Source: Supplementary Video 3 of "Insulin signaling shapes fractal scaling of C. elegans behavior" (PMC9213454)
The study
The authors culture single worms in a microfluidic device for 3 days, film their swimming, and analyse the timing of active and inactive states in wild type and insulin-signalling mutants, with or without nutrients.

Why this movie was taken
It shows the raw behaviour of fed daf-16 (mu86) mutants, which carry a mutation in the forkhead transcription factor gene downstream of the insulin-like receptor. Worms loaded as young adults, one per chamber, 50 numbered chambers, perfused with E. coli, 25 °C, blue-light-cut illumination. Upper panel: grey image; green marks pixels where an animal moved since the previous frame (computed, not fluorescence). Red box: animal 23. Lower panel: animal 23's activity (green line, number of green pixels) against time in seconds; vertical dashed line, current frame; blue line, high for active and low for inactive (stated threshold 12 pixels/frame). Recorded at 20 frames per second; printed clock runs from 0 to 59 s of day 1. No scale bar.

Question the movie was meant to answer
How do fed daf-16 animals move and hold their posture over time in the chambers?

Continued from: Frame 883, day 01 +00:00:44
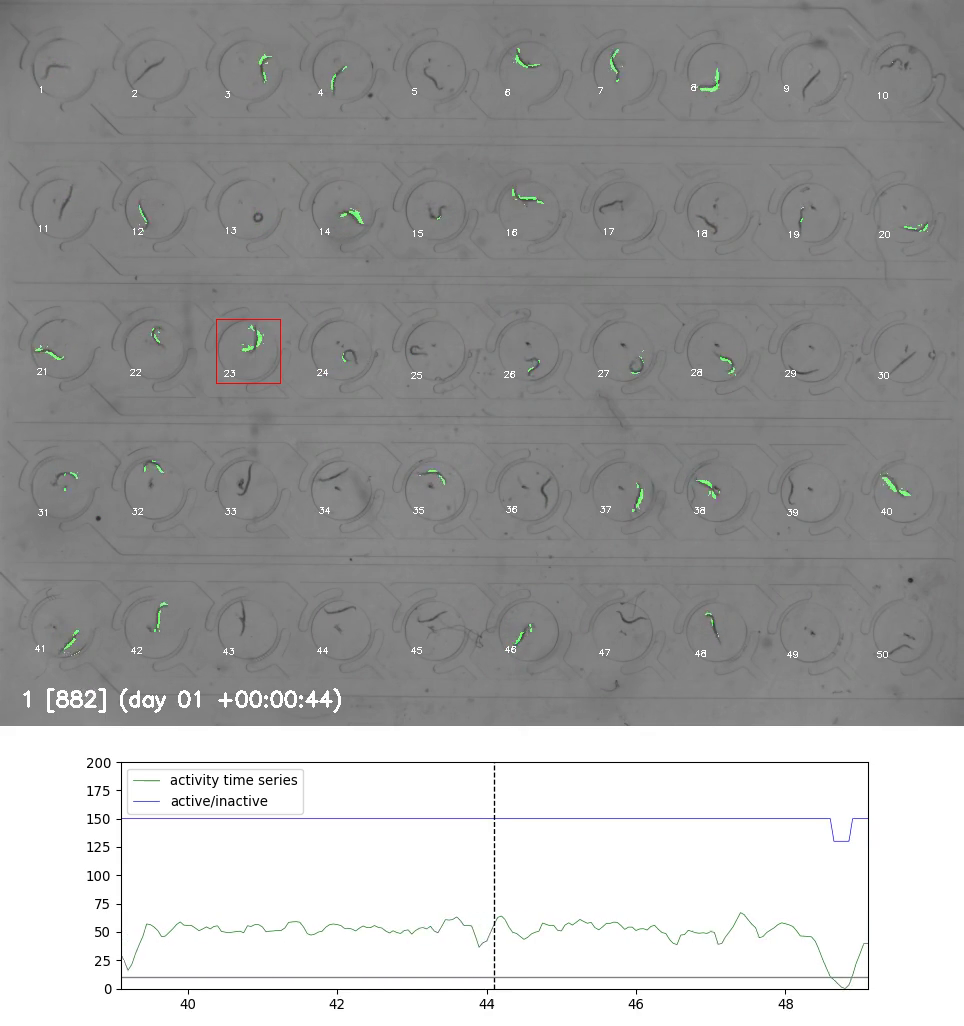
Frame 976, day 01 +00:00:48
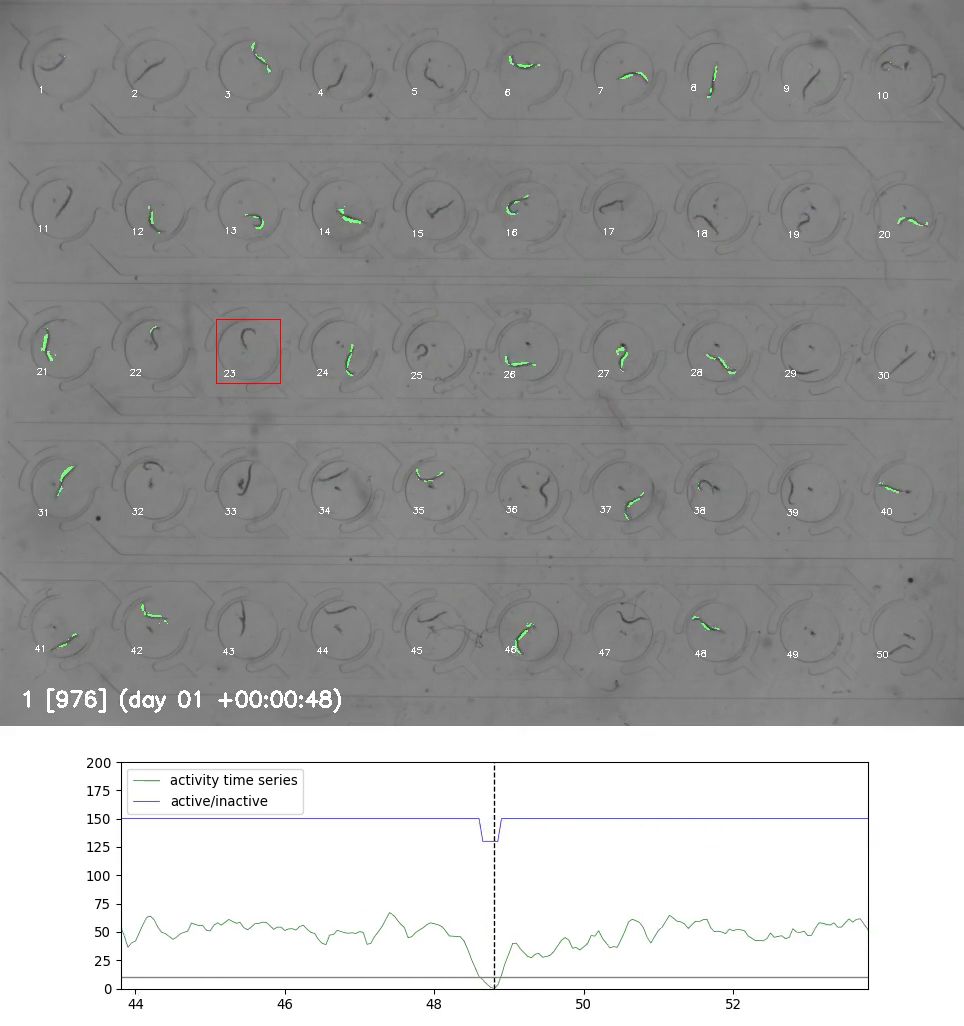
Animal 23's motor circuit makes another brief stop: activity falls from about 45 pixels to near zero within roughly 0.5 s, and the body holds an open hook at 48.8 s. It held a similar hook at the start of its long stop near 23 s, so posture at arrest does not reveal how deep the arrest is.

Coiled animals release in different sequences. Animal 24, still in its coil for about half a second, moves while coiled, opens through a C, then swims; 13 and 27 hold still rings at 44.9 s and are open and moving by 45.6 s. Animal 26 uncoils, pauses in an S, then swims, so release and rhythmic drive are separable. Animal 31 now swims extended. Animal 20 shows rest without curling: it lies almost straight and unmarked for over a second from about 46.7 s, then restarts.

Animal 22, a steady swimmer earlier, moves in ever shorter, partial bends and is nearly still by the end. Animal 25 moves only near one end. Animals 4, 19 and 32 are now unmarked. Animals 9 and 33 remain still, and 2 and 34 change little.

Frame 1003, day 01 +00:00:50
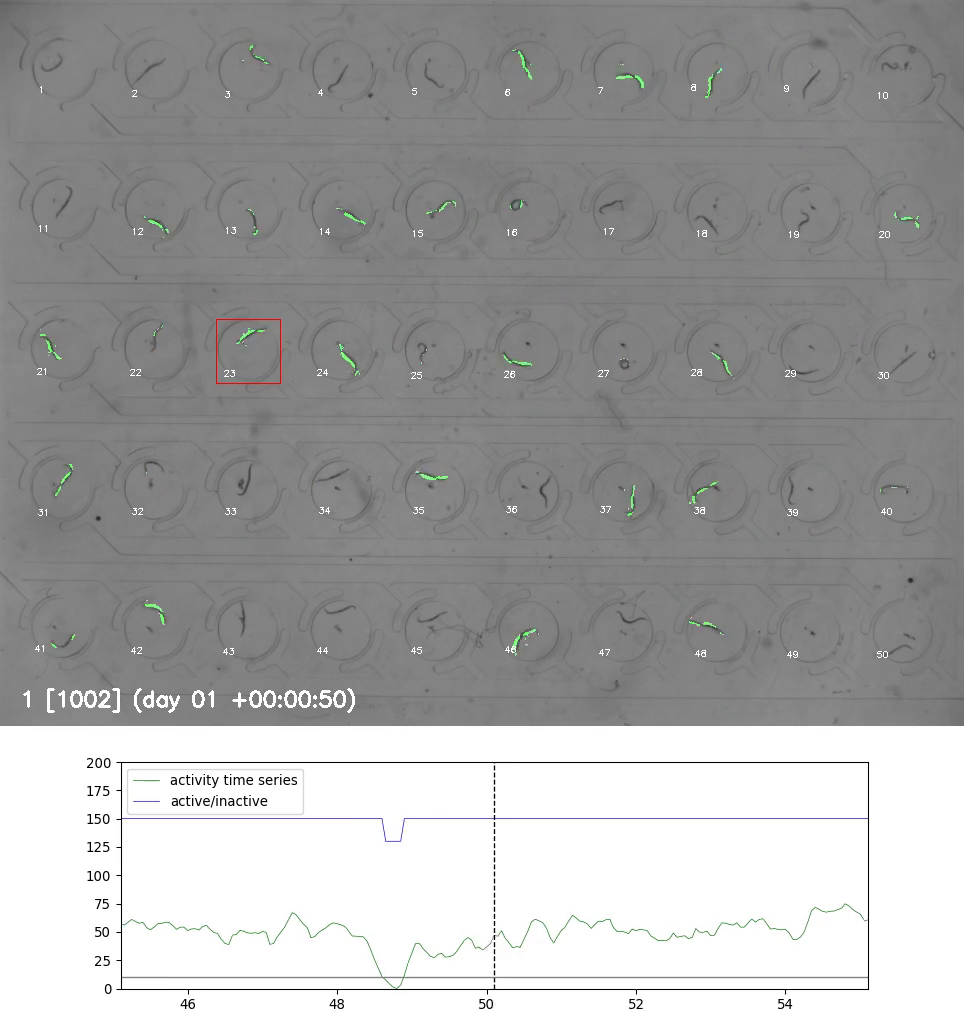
Animal 23's motor circuit restarts within about 0.2 s, but full strokes return more slowly. Activity reaches 40 pixels near 49.1 s, sags to about 28, then pulses up to 45 and beyond while the body leaves its hook for a shallow, moving curve by 50.1 s. This supports drive returning before full stroke extent, probably because residual one-sided muscle tone limits the first bends.

Animal 27 does the reverse: it keeps moving while curled, then stops in a tight coil by about 49.9 s. Animal 16 closes from a moving C into a ring, with movement marked in the ring at the end. Animal 40, swimming until about 49.4 s, stops almost straight. Animal 38, nearly still in a curl, opens and bends along much of its body, and 15 leaves its held posture and moves extended. Animal 13 coils only in passing.

Animals 9 and 33 remain still, and 2 and 34 change little.

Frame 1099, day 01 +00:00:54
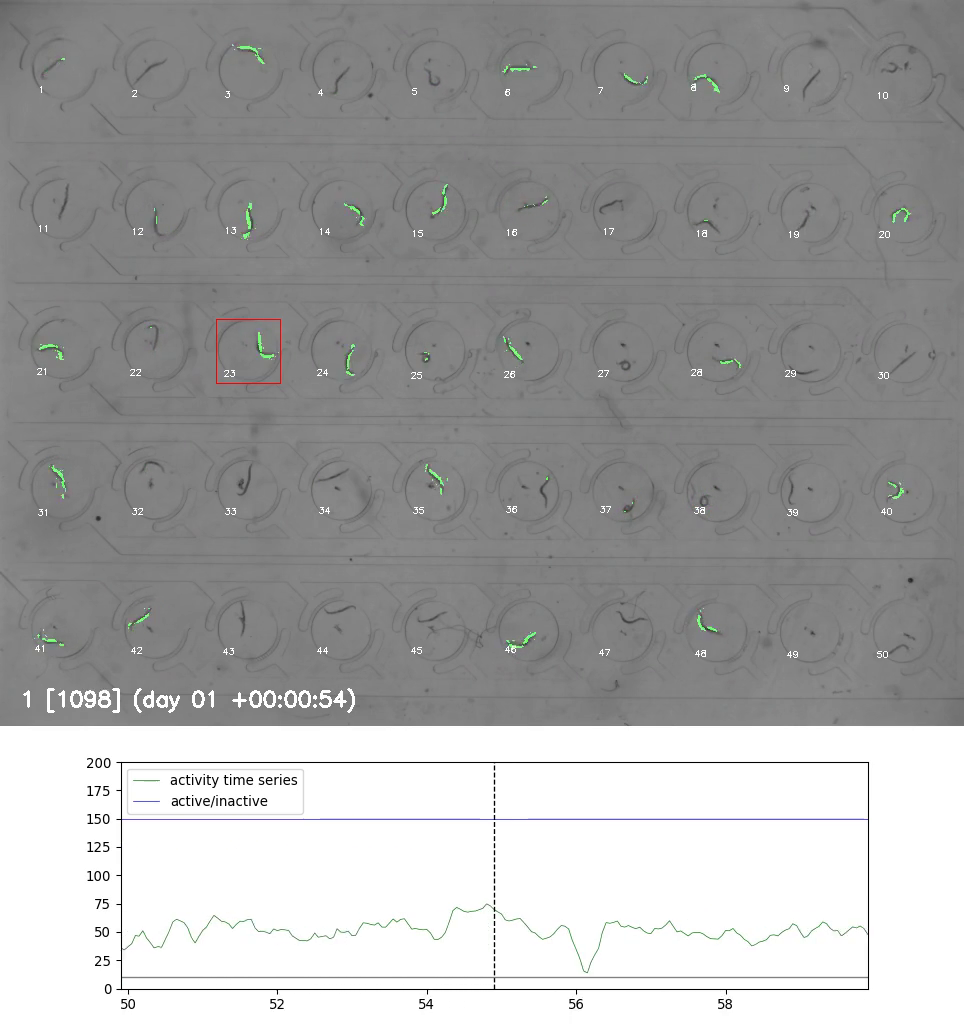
Animal 23's motor circuit regains full vigour after its brief stop: the body keeps changing between arched, bent and L-shaped postures, and activity rises from about 40–65 pixels to 70–75 near 54.8 s, among the highest values of its record.

Animal 20 coils twice: curled near 51.7 s, it moves again almost at once, then recoils and lies still for only about 0.7 s from 52.9 s before opening into a moving arch. Animal 40 shows the slower sequence: it stopped almost straight and unmarked, one end then curls over with only faint motion until 52.4 s, and it restarts in weak partial bends. Animal 16 leaves its ring and swims extended, whereas 37 and 38 go from broad strokes to coils; 37 is unmarked from about 54.4 s while 38 moves slightly. Animal 27 remains in its coil for nearly 5 s, with only one faint movement, so it is not always quick to release.

Animal 22 lies unmarked for most of the interval while its body changes from an S to a long hook. Animal 1 leaves its held curve, extended but moving only in part. Animals 9, 29, 33 and 39 hold their postures throughout.

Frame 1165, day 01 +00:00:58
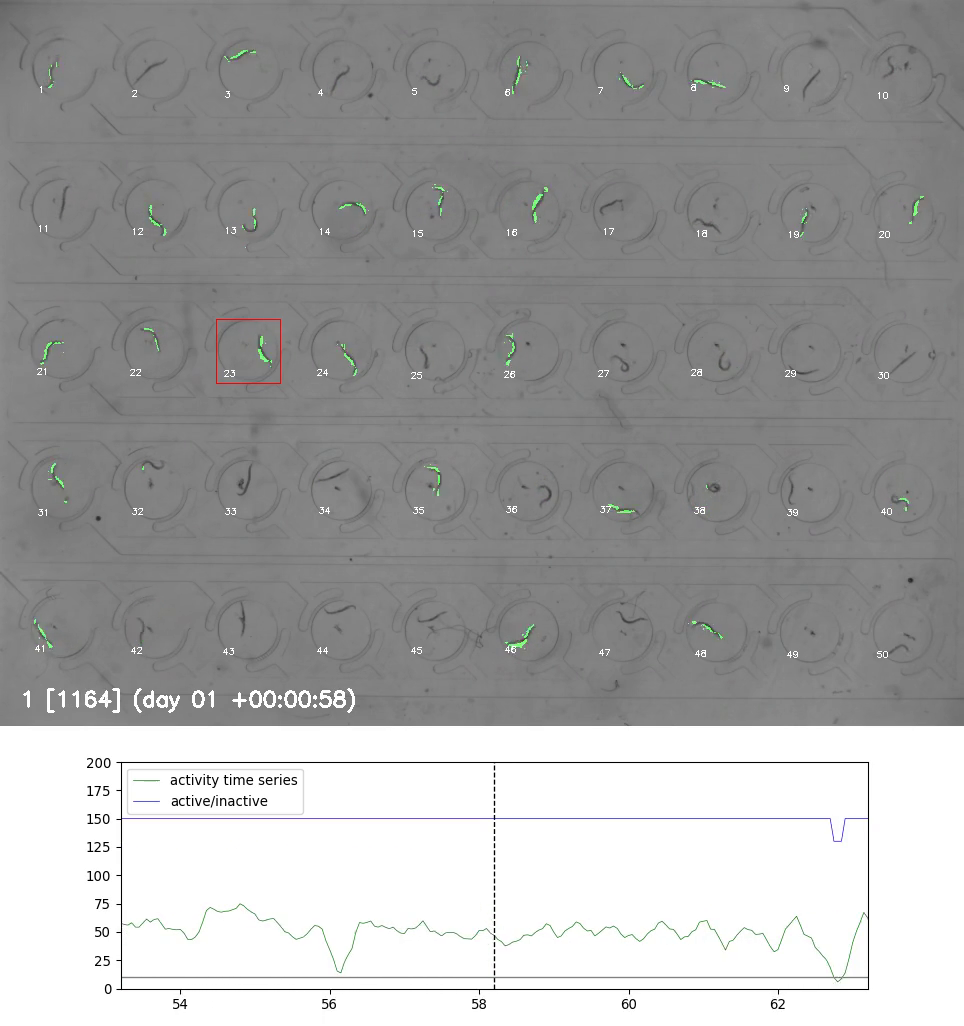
Animal 23's motor circuit nearly stops again but recovers without losing vigour: activity falls to about 14 at 56.1 s, returns near 58 within 0.3 s, then stays around 40–60 as the body keeps changing shape. Staying just above threshold, this dip fits graded suppression of motor drive.

Animal 37 moves inside its coil by about 56 s, leaves it and swims extended, whereas 27 loosens its long-held coil into an unmarked hook, so muscle tone probably relaxes without rhythmic drive. Animal 25 also opens and is unmarked. Animal 28 stops hooked after sustained bending; 42 shows an unmarked curve at the very end, perhaps only a stroke reversal. Animals 19 and 22 restart, 22 after about 7 s with little movement.

Animals 9, 33, 29, 30 and 39 have held their postures for about 58 s. Their stillness cannot be told apart from death or paralysis here, whereas 2 and 34 have shifted posture and are alive. Without wild type in the same recording, none of this timing can be attributed to DAF-16 loss.

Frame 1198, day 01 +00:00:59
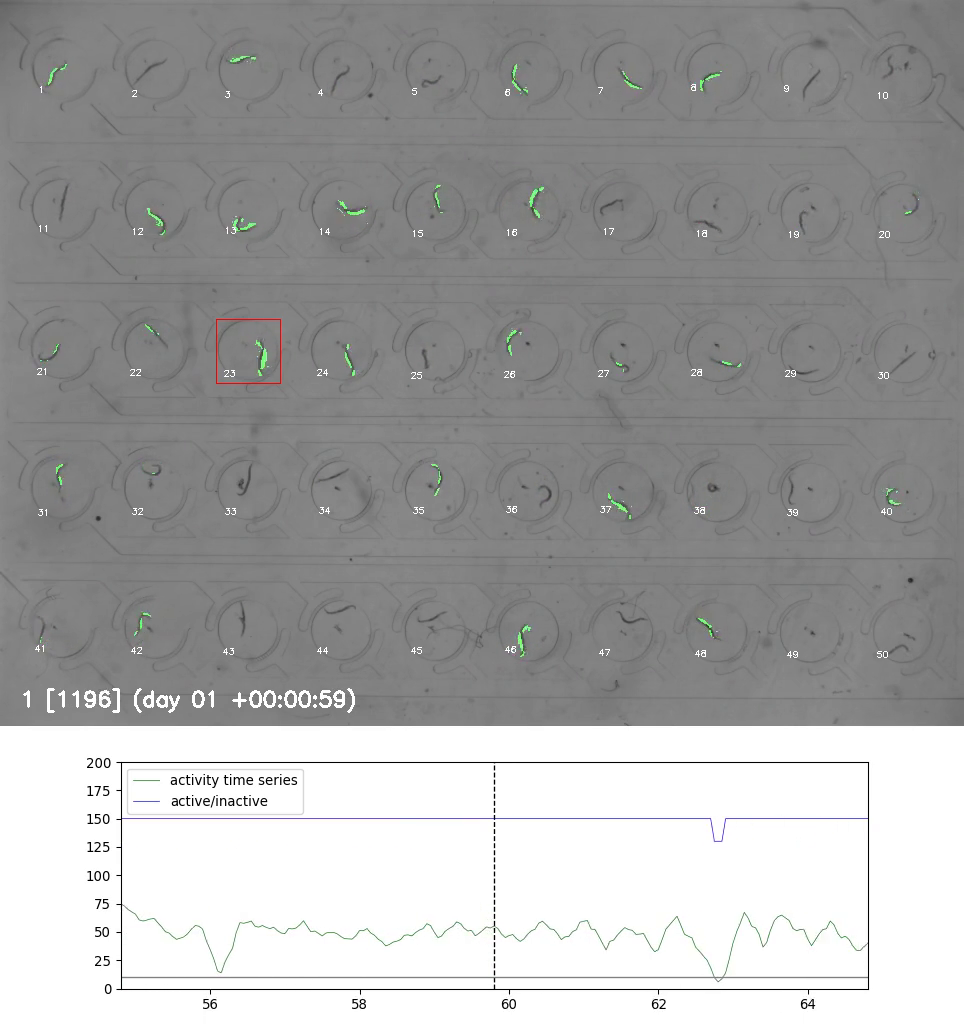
Animal 23's motor circuit ends the minute still swimming: its body keeps switching between bowed and straighter shapes while activity ripples between about 40 and 58 pixels, without signs of fatigue.

Animal 42 moves again by about 58.5 s, confirming that its stop was brief, though it pauses for a moment in a curve near 58.9 s. Animal 28 leaves its hook with broad bending at first, then moves mainly at one end, and 27 shows its first clear movement since its long stop while still hooked, so drive probably returns locally before spreading. Animal 13 curls and reopens within about 0.5 s. Conversely, 38 loses its last motion in a coil, and 19's restart fails, leaving it in an open curve.

Animals 9 and 33 remain still. Fed daf-16 mutants thus combine sustained swimming, pauses of very different lengths, and rest in straight, curved or coiled postures, with slow changes of posture continuing in several animals that have stopped swimming.

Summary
In worms, motor neurons drive opposing dorsal and ventral body-wall muscle, while upstream circuits start and stop swimming. These fed daf-16 mutants still run that system without normal DAF-16. From 0 s, animals were in mixed states (27 of 50 chambers marked) and switched individually. Animal 23 alternated its bends about every 0.5–0.6 s at about 40–70 pixels per frame, stopped for about 0.3–0.4 s near 8.1 and 14.9 s, then entered a quiet period from 23.3 to 28.7 s, broken by weak attempts near 26.0 and 27.8 s. It regained full activity by about 31.5 s, arguing against exhaustion, nearly stopped at 39.2 and 56.1 s, and paused again near 48.8 s. Other animals coiled and released: 46 and 42 took about 2 s to resume swimming (15–17 and 18.6–21 s), 7 lay curled from 39.6 to 42.3 s, and 27 stayed coiled from about 50 to 55 s. Animal 12 rested uncoiled for about 13 s. In 37, 42 and 40 the body kept winding up after swimming stopped, so one-sided contraction outlasted rhythmic drive. Animals 9, 29, 30, 33 and 39 held their postures throughout; 2 and 34 shifted theirs.

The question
The movie answers partly. Descriptively it is clear: about half the animals swim in sustained bouts with pauses lasting from a fraction of a second to over 10 s, and they hold straight, curved or coiled postures when inactive. The 13-s frame shows swimmers beside still animals, with two brief stops in 23's trace. The 26-s frame shows its long, interrupted quiet period; at 44 s, 13 is a still ring while 23 swims steadily; at 59 s, 38 is coiled and still. Bent sub-second stops such as 23's fit the posing described in this animal [PMC7478975]. In the companion movies, 46 chambers (wild type) and 12 (daf-2) held animals active for over 30% of the minute, against 26 here. Among such swimmers, about 30% of pauses here were tightly curled, against about 15% in wild type. Each is one short recording, so animal condition cannot be separated from genotype; population timing, multi-day patterns and the effect of feeding remain unshown.

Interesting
Animal 23 falters after its long stop, with two failed attempts. Across mostly active animals, movement in the first second after a stop was about 0.5 of usual after stops up to 1 s and 0.4 after stops of 2 s or more, a weak trend with exceptions: 26 restarted strongly after 2.3 s. Long stops might be a deeper state, with low confidence; relate stop length to restart across many bouts, and image calcium in sleep-promoting RIS and command neurons.

Coiling and movement separate: 21 moved while coiled, 26 paused while straight, and 27 loosened its coil while unmarked. Of 58 stops of at least 1 s in animals that also swam, 16 tightened while stopped, 3 loosened and 39 changed little. Activating RIS elsewhere halts motor-neuron oscillation while muscle tone is kept [PMC6736843], so a similar stop is a plausible cause here. The dissociation is fairly certain, its cause is not; image dorsal and ventral muscle calcium.

Inactive animals differ. Animals 9, 29, 30, 33 and 39 never changed posture, whereas 2, 17, 44 and 50 bent slowly with almost no motion marks, below what the activity measure detects. The slow ones are probably quiescent with drifting muscle tone; the fixed ones could be quiescent, paralysed or dead. Confident they differ; test arousal with blue light or vibration.

